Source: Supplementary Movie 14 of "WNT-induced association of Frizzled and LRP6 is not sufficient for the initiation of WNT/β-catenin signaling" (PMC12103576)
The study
The authors use energy-transfer assays, signalling readouts and single-molecule microscopy to ask how WNT ligands act on the receptor FZD5 and the co-receptor LRP6 at the cell surface.

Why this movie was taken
It is the untreated (no added WNT) condition for LRP6-5A, a mutant lacking the phosphorylation sites in its C-terminal tail. Living CHO-K1 cells transiently express SNAP-FZD5 (labelled with SiR-647) and Halo-LRP6-5A (labelled with R110) at low density, imaged by two-colour TIRF microscopy at 37 °C. This is not the raw image but a single-panel plot of computed single-particle tracks derived from Movie 13: magenta traces are FZD5, green traces are LRP6-5A, and blue traces mark stretches scored as the two moving together. Images were acquired every 33 ms and playback is described as real time; the file has 100 frames, some repeated, so the exact time per frame is unsure. No clock or scale bar is visible in the frames supplied.

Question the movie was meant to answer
Without added WNT, how do single FZD5 and LRP6-5A molecules move in the membrane, and where and for how long, if at all, do their tracks coincide?

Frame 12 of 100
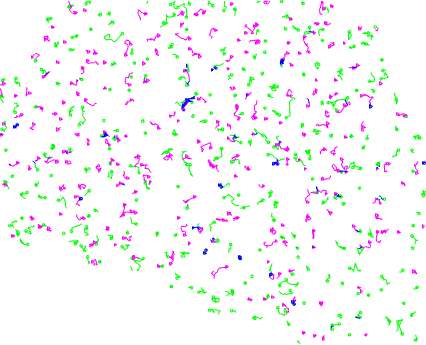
FZD5, a seven-helix receptor, and LRP6, a single-pass co-receptor, share the plasma membrane of a living CHO-K1 cell, where each molecule is jostled by lipids and may be slowed by the cortex or by endocytic pits. From other work, WNT bridges the two; DVL gathers at FZD, kinases phosphorylate LRP6's tail, and the tail then captures Axin, which stabilises β-catenin. LRP6-5A lacks its tail phosphorylation sites, so that last step should be crippled while its WNT-binding ectodomain remains. With no WNT added, the movie asks how much pairing exists at baseline without that tail phosphorylation.

The receptors are mostly dispersed and moving separately. About 200 FZD5 and 225 LRP6-5A molecules are tracked from the start, yet only about eight pairs are scored in the first frame and about 15 at any one time afterwards; the nearly 60 co-moving stretches now drawn are mostly the traces of contacts already over. Both receptors leave a mix of wandering paths and tight knots, suggesting free diffusion alongside confinement, although short paths may simply be new tracks.

In the left interior one pair stays together for about seven frames, then both molecules are tracked on separately, so that contact was truly reversible. The longest stretch, in the upper interior, is laid down over about 0.7 µm by several overlapping meetings rather than one pair. Chance crossings below the optical resolution, shared trapping and real ligand-independent complexes remain possible.

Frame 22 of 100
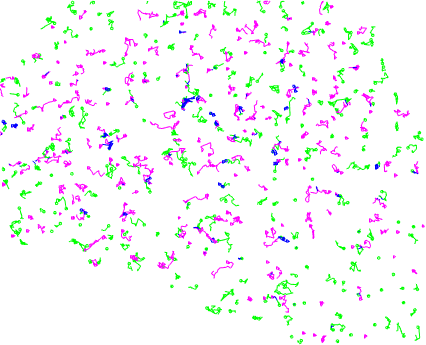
FZD5 and LRP6-5A keep exploring the membrane independently, meeting often but seldom staying together, over about a third of a second. Many FZD5 and LRP6-5A molecules have lengthened their wandering paths, as free diffusion would produce. Some LRP6-5A knots stay just as compact, so these were not merely new tracks; those molecules are probably held by the cortex, a pit or another partner.

Most new co-moving stretches come and go within a few frames, and at least one partnership ends with LRP6-5A still tracked alone. A few last longer: in the left interior, beside the trace of a pair that has already parted, another pair meets about halfway through and is still moving together at the end. At the long upper-interior stretch, contact is apparently renewed until about frame 20 before FZD5 is tracked alone there, and a separate pair then meets at its edge. The drawn stretches therefore accumulate (to nearly 90), while pairs actually together stay at about 15.

Rapid turnover favours chance encounters or weak, short-lived contacts, and dye bleaching or a missed detection could also cut some short. No large receptor cluster forms.

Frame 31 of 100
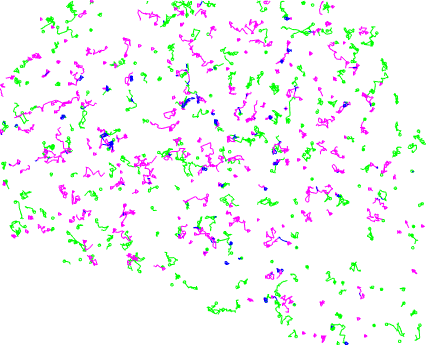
FZD5 and LRP6-5A still spend most of their time apart, but co-moving pairs now differ more clearly in lifetime. Most contacts are fleeting: a looping LRP6-5A molecule in the cell's interior meets a FZD5 for only a few frames, then FZD5's path continues without it. Elsewhere a partnership ends as the LRP6-5A track stops while FZD5 keeps its old co-moving stretch, confirming that a drawn stretch need not mean current contact.

A minority last longer. The left-interior pair that lengthened earlier adds more shared path within the same small patch until about frame 27, roughly ten frames in all, and then both receptors are tracked there unpaired, so this contact ended without needing dye loss. A compact pair farther toward the cell's lower edge stays marked almost throughout, until its whole FZD5 track vanishes in one step, and another pair barely moves at all. Such confined pairs could be weak ligand-independent complexes, but two receptors held in one cortical compartment or endocytic pit would look alike; a pair travelling far together would argue better for binding. Losses are matched by new encounters across the membrane, without a visible build-up of clusters, probably a steady baseline.

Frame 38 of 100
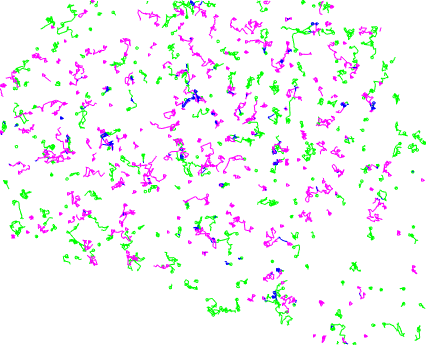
Pairing keeps turning over at baseline: FZD5 and LRP6-5A meet across the membrane, part, and usually resume separate movement. In the cell's interior, a FZD5 that briefly shared a looped path with LRP6-5A continues alone, while nearby an LRP6-5A outlives its own encounter. Near the lower edge, a compact pair stops being scored for about four frames although both molecules stay side by side, and is then scored again in the same spot. Confinement can thus make the same two receptors meet repeatedly, or the score itself may flicker around its distance limit.

The clearest lasting contact is at the long upper-interior site, where a new pair keeps lengthening the shared path but folds back within the same small patch. Near the opposite flank of the cell, a newly met pair stays together for several frames and makes a short excursion. Such joint movement is somewhat more suggestive of weak binding than a stationary knot, but a shared cortical compartment or repeated re-encounters could still produce it. If these pairs are real complexes, they need neither added WNT nor phosphorylation of LRP6's mutated tail sites, though CHO cells' own WNT cannot be excluded here.

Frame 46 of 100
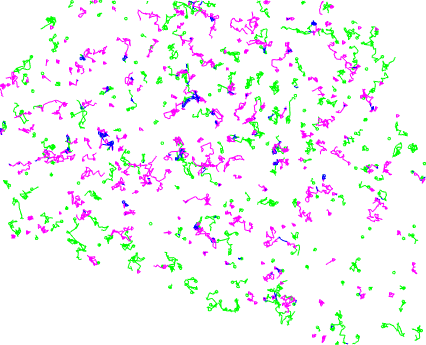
FZD5–LRP6-5A contact continues to turn over without building up, and new meetings still arise beside the few sites that persist. About ten pairs are together at a time, fewer than before. In the cell's interior, a newly detected LRP6-5A starts to co-move with a FZD5 within a few frames. A long-marked compact pair nearby loses its LRP6-5A track and most of its shared path. Shared path also shrinks at the compact sites near the lower edge and the opposite flank.

The folded upper-interior site keeps its mark in its small patch, but its pair is last seen moving together at about frame 41, so the mark is by now a memory of contact. Two other interior sites add compact shared path. None carries its pair far, so confinement together remains as plausible as weak binding.

Whole tracks also vanish: one FZD5 knot overlying an LRP6-5A path disappears while LRP6-5A remains. That overlap was not scored as co-movement, probably because the two visited at different times. Bleaching, missed detection or departure from the membrane could each end a track, so a lost pair is not necessarily a broken bond.

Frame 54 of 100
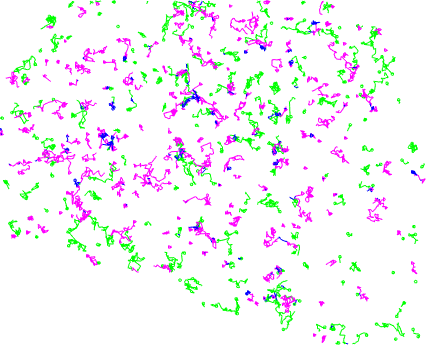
FZD5–LRP6-5A pairing remains a turnover of short meetings, with losses roughly offset by new contacts across the membrane. In the upper interior, one pair loses its LRP6-5A track and most of its shared path, while a new pair forms close by and stays marked for several frames in a tight spot. Another new pair starts farther toward the lower edge and barely travels, whereas two older compact pairs drop out and one encounter in the lower half lasts only a frame or two.

At the long folded site in the upper interior, contact is renewed for about four frames and adds a short spur. FZD5 then leaves this spur alone, running out of the patch over the next few frames with no LRP6-5A beside it. The trap, if there is one, does not hold FZD5, although the partner's own track may have been lost rather than left behind. Long-lived FZD5 paths elsewhere also outlast LRP6-5A tracks that had crossed them, which fits independent movement or dye loss better than a stable complex.

New pairs settling in place probably reflect local trapping or weak, brief binding. Neither is building larger receptor assemblies.

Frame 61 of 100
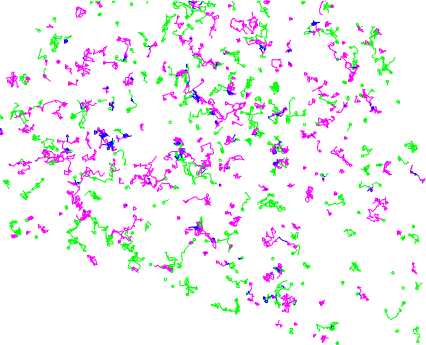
FZD5 and LRP6-5A still meet and part, with about ten pairs together at a time, while a few pairs show that co-movement can include short travel. In the central interior, a compact pair extends its shared path along a short line over about two frames, then adds little. At the crowded left-interior site, two pairs move outward side by side at the same time: one, together for about ten frames, reaches out and back over roughly 0.6 µm, and the other begins when an LRP6-5A that had been sitting still moves over to a nearby FZD5. This favours brief binding slightly over trapping at one fixed point, though a shared compartment could allow the same excursions. Other contacts form in tight spots nearby and among the FZD5 paths at the upper left.

The broad shared trace in the upper interior shrinks abruptly in one step rather than retracting, as expected if a contributing track ended; bleaching or missed detection could do this without unbinding. Another pair toward the right flank is marked for only a few frames before LRP6-5A carries on with little shared path.

Near the lower edge, one LRP6-5A molecule makes a long, fairly straight excursion unpaired, showing that receptors outside such contacts remain mobile.

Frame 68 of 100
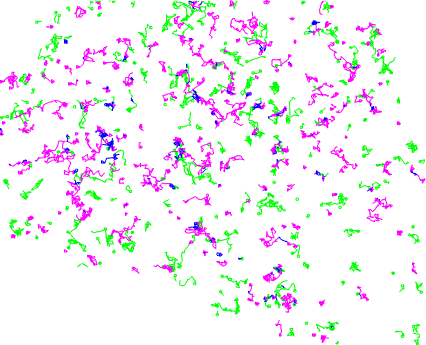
FZD5 and LRP6-5A hold the same baseline of brief contacts, and a few new pairs now show small joint excursions. In the upper interior, a pair meets early in this interval, adds shared path within a few frames and then stays in a tight patch. Just below the long folded interior site, another pair traces a short, bent path together while an older neighbouring contact disappears. This limited travel fits weak binding, but also two receptors roaming one cortical compartment.

Other contacts remain fleeting: beside a looping FZD5 path in the central interior, a pair is marked for a few frames and is then lost, leaving most of the FZD5 path. Nearby, a FZD5 knot loses its older shared stretch.

Several unpaired LRP6-5A paths near the lower edge, and an unpaired FZD5 knot, also vanish whole, so track loss does not require unbinding. No larger assemblies form, consistent with turnover rather than accumulation.

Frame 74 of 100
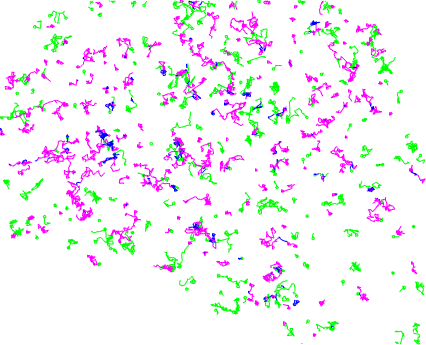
FZD5 and LRP6-5A still turn over brief contacts without building assemblies, but one pair now offers better evidence of sustained joint movement. Just below the folded interior site, the pair that traced a short bent path earlier keeps adding shared path, running back and forth along the same short strip. Continued growth, unlike a retained trace, means both molecules are still moving in step; weak binding could do this, as could a narrow cortical corridor holding both.

Elsewhere contact is short: near the right flank, a new pair is marked for only about two frames and then lost. In the upper interior, a long FZD5 path and much of its shared stretch vanish together, so that loss may reflect dye or tracking failure rather than unbinding. Meanwhile, new pairing appears on a previously unpaired FZD5 nearby and at the end of a wandering FZD5 path farther right, keeping losses roughly offset.

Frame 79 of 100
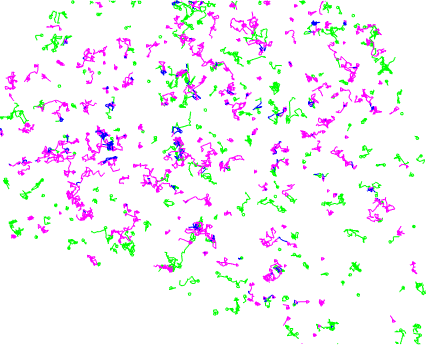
FZD5 and LRP6-5A keep meeting and parting, though only about seven pairs are together at a time here, the fewest so far, and this interval catches a pair forming. In the central interior, a newly tracked FZD5 sits beside the end of a long, wandering LRP6-5A path. It comes into reach, the two are scored together at about frame 76, roughly three frames after FZD5 was first seen, and they then add shared path over a short, curved route of about half a micrometre. This LRP6-5A was mobile and unpaired beforehand, so its contact did not begin in an obvious long-standing trap. Weak binding is plausible, but a chance meeting in one compartment is not excluded.

The strip-like pair below the folded left-interior site stops gaining shared path, and an adjoining LRP6-5A path vanishes. If that was the partner's track, the pair's continued marking no longer shows contact. At the folded site itself, a nearby LRP6-5A apparently comes back into contact with FZD5 inside the same patch.

Elsewhere, a compact upper-interior pair loses its shared stretch first and its LRP6-5A path soon after. A right-flank pair vanishes with its FZD5 track, so bleaching or tracking failure could explain that loss. No clustering becomes visible.

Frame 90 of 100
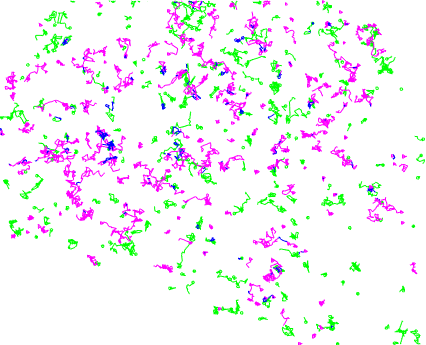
FZD5 and LRP6-5A keep up the same turnover, and two contacts now end with both partners still in view. The central-interior pair caught forming earlier parts at about frame 82, after some six frames (about 0.2 s): both molecules stay tracked, LRP6-5A on one side and FZD5 drifting off on the other. In the left interior, another LRP6-5A leaves its FZD5 after only three frames and carries on alone. Neither loss can be blamed on dye bleaching, so these contacts were reversible.

Also in the left interior, two neighbouring FZD5 molecules are each briefly paired with a different LRP6-5A. In the upper interior, an LRP6-5A that had met one FZD5 shortly before, and kept its old mark after that FZD5 track vanished, is met by a newly detected FZD5 at about frame 89: one co-receptor can apparently take successive partners.

Near the right flank, a pair forms early and stays marked for several frames in a small patch, until the LRP6-5A track ends and a remnant is left on FZD5. Lower down, a large FZD5 path and most of its shared stretch vanish in one step while LRP6-5A remains, more like bleaching or tracking failure than proven unbinding. The folded left-interior site barely widens, but contact is probably renewed inside it again and again; its strip-like neighbour stays silent.

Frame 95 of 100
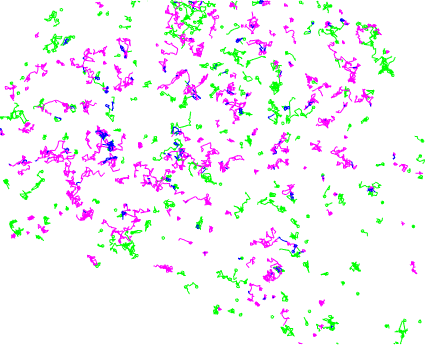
FZD5 and LRP6-5A keep forming and losing contacts to the end of the record, still without net build-up. In the right interior, an LRP6-5A that had been tracked unpaired within a small area for about seven frames becomes paired about two frames into this interval and stays marked in the same tight spot. Here the co-receptor was already confined before FZD5 arrived, so a shared trap explains the pair at least as well as weak binding. A looped FZD5 farther down is joined by LRP6-5A and adds shared path over the last two frames.

Another pair, toward the right, moves jointly for about a frame before LRP6-5A is lost and FZD5 travels on. In the upper interior, a pair loses its LRP6-5A path first and its shared loop a frame later. Unpaired FZD5 at the right flank also vanishes whole, so dye or tracking loss still limits apparent lifetimes.

Baseline pairing thus persists without LRP6's tail phosphorylation sites, but this movie alone cannot tell weak affinity from coincidence.

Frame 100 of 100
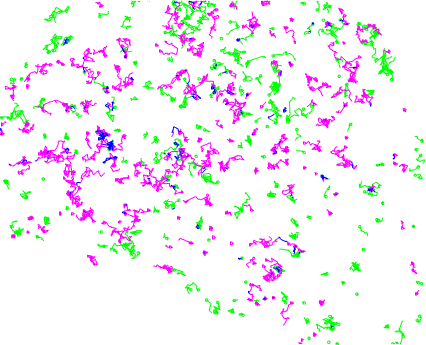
FZD5 and LRP6-5A end the record still swapping partners, with about ten pairs together at a time against about 15 early on, as might be expected when fewer labelled molecules remain visible. In the central interior, the wandering LRP6-5A whose pairing had already ended vanishes in one step, while its former FZD5 partner carries on a short way off with its old mark. That late loss is dye or detection failure and says nothing about unbinding, which came earlier.

New meetings still arise. In the upper interior, a FZD5 at the end of a long roaming path becomes paired with an LRP6-5A in the last two frames. Toward the right, a small pair adds shared path and shifts a short way together, as weak binding or one shared compartment would allow. Another interior pair loses its mark and its LRP6-5A within about two frames, and the long folded site barely changes.

Without added WNT, then, this movie shows mobile receptors making mostly short contacts with no build-up. Whether these exceed chance needs comparison with a non-interacting control and with WNT-treated cells.

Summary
FZD5 and LRP6-5A diffuse in the CHO-K1 plasma membrane, where they can meet by chance, share a trap or bind weakly. From other work, WNT bridges them, and phosphorylation of LRP6's tail then helps capture Axin (PMC2654145); LRP6-5A should be crippled at that last step. The record spans about 3.3 s if each frame is 33 ms; no two successive frames are identical.

By frame 12 (~0.4 s) both receptors are dispersed, with wandering and confined tracks; nearly 60 co-moving stretches are drawn, but only about 15 pairs are together at once. By frame 38 (~1.3 s) most contacts have proved fleeting, while a few, mainly in the interior, last longer. Short joint excursions of about half a micrometre recur, clearest at frames 53–81 (~1.8–2.7 s). One pair forms from a mobile, unpaired LRP6-5A at frame 76 and parts at frame 82 with both molecules still tracked, well before LRP6-5A's track ends at frame 99. About ten pairs remain together at a time by the end, with fewer molecules visible, and no large assemblies build up.

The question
Largely answered for this cell. Without added WNT, FZD5 and LRP6-5A mix wandering with local confinement and spend most of their time apart. Of roughly 200 molecules of each, about 13 pairs coincide at any moment, scattered across the membrane. Contacts lasting at least three frames have a median of about five (~0.15 s), and only about 4% reach 15 frames (~0.5 s); few travel together. Bleaching and missed detection shorten some, but several pairs part with both molecules in view.

Companion plots, counted the same way, give about 13 pairs at a time for LRP6 with the β2 adrenergic receptor, a non-partner control, and about 13 for untreated FZD5 with wild-type LRP6. LRP6-5A soon after WNT-3A gives about 22, with about 16% of contacts reaching 15 frames. In the first frame, close FZD5–LRP6-5A neighbours (within ~0.1 µm) number 8 here, against about 4 expected by chance, and 24 against about 5 with WNT-3A. Baseline pairing here is therefore hard to tell from coincidence, whereas WNT-3A's excess shows that LRP6-5A can probably still be bridged to FZD5. This is one cell per condition, and the pair counts are not corrected for receptor density.

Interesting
1. Co-movement recurs at neighbouring spots in the left interior (frames 3–95): about nine separate contacts within ~0.9 µm, where one is expected if spread evenly. The raw recording of this cell (Movie 13) shows its brightest persistent FZD5 patch there, which a track plot cannot show. Sure of the clustering, unsure of the cause: local crowding of FZD5 alone would raise chance meetings, and an endocytic pit is possible, since LRP6 signalling depends on the AP2 clathrin adaptor (PMC12095580). Test: image clathrin or actin alongside, and compare with randomised tracks at matched local density.

2. An LRP6-5A knot in the upper interior stays compact throughout, about 0.6 µm across at frame 31 and 1.2 µm at the end, with no scored partner of its own at most frames. LRP6-5A may therefore be trapped without FZD5, and such traps could also generate apparent pairs. Fairly sure of the confinement, though one molecule or successive visitors could produce it. Test: track LRP6-5A without FZD5, with clathrin or actin perturbed.

3. One LRP6-5A in the upper interior meets a FZD5 at frames 75–76 and, after that FZD5's track ends, a newly detected one at frame 89, suggesting serial encounters. Moderate confidence: the LRP6-5A track is continuous, but the second FZD5 could be the first detected again. Test: use sparser labelling and longer-lived dyes, block endogenous WNT secretion with a Porcupine inhibitor, and compare with the non-interacting receptor.

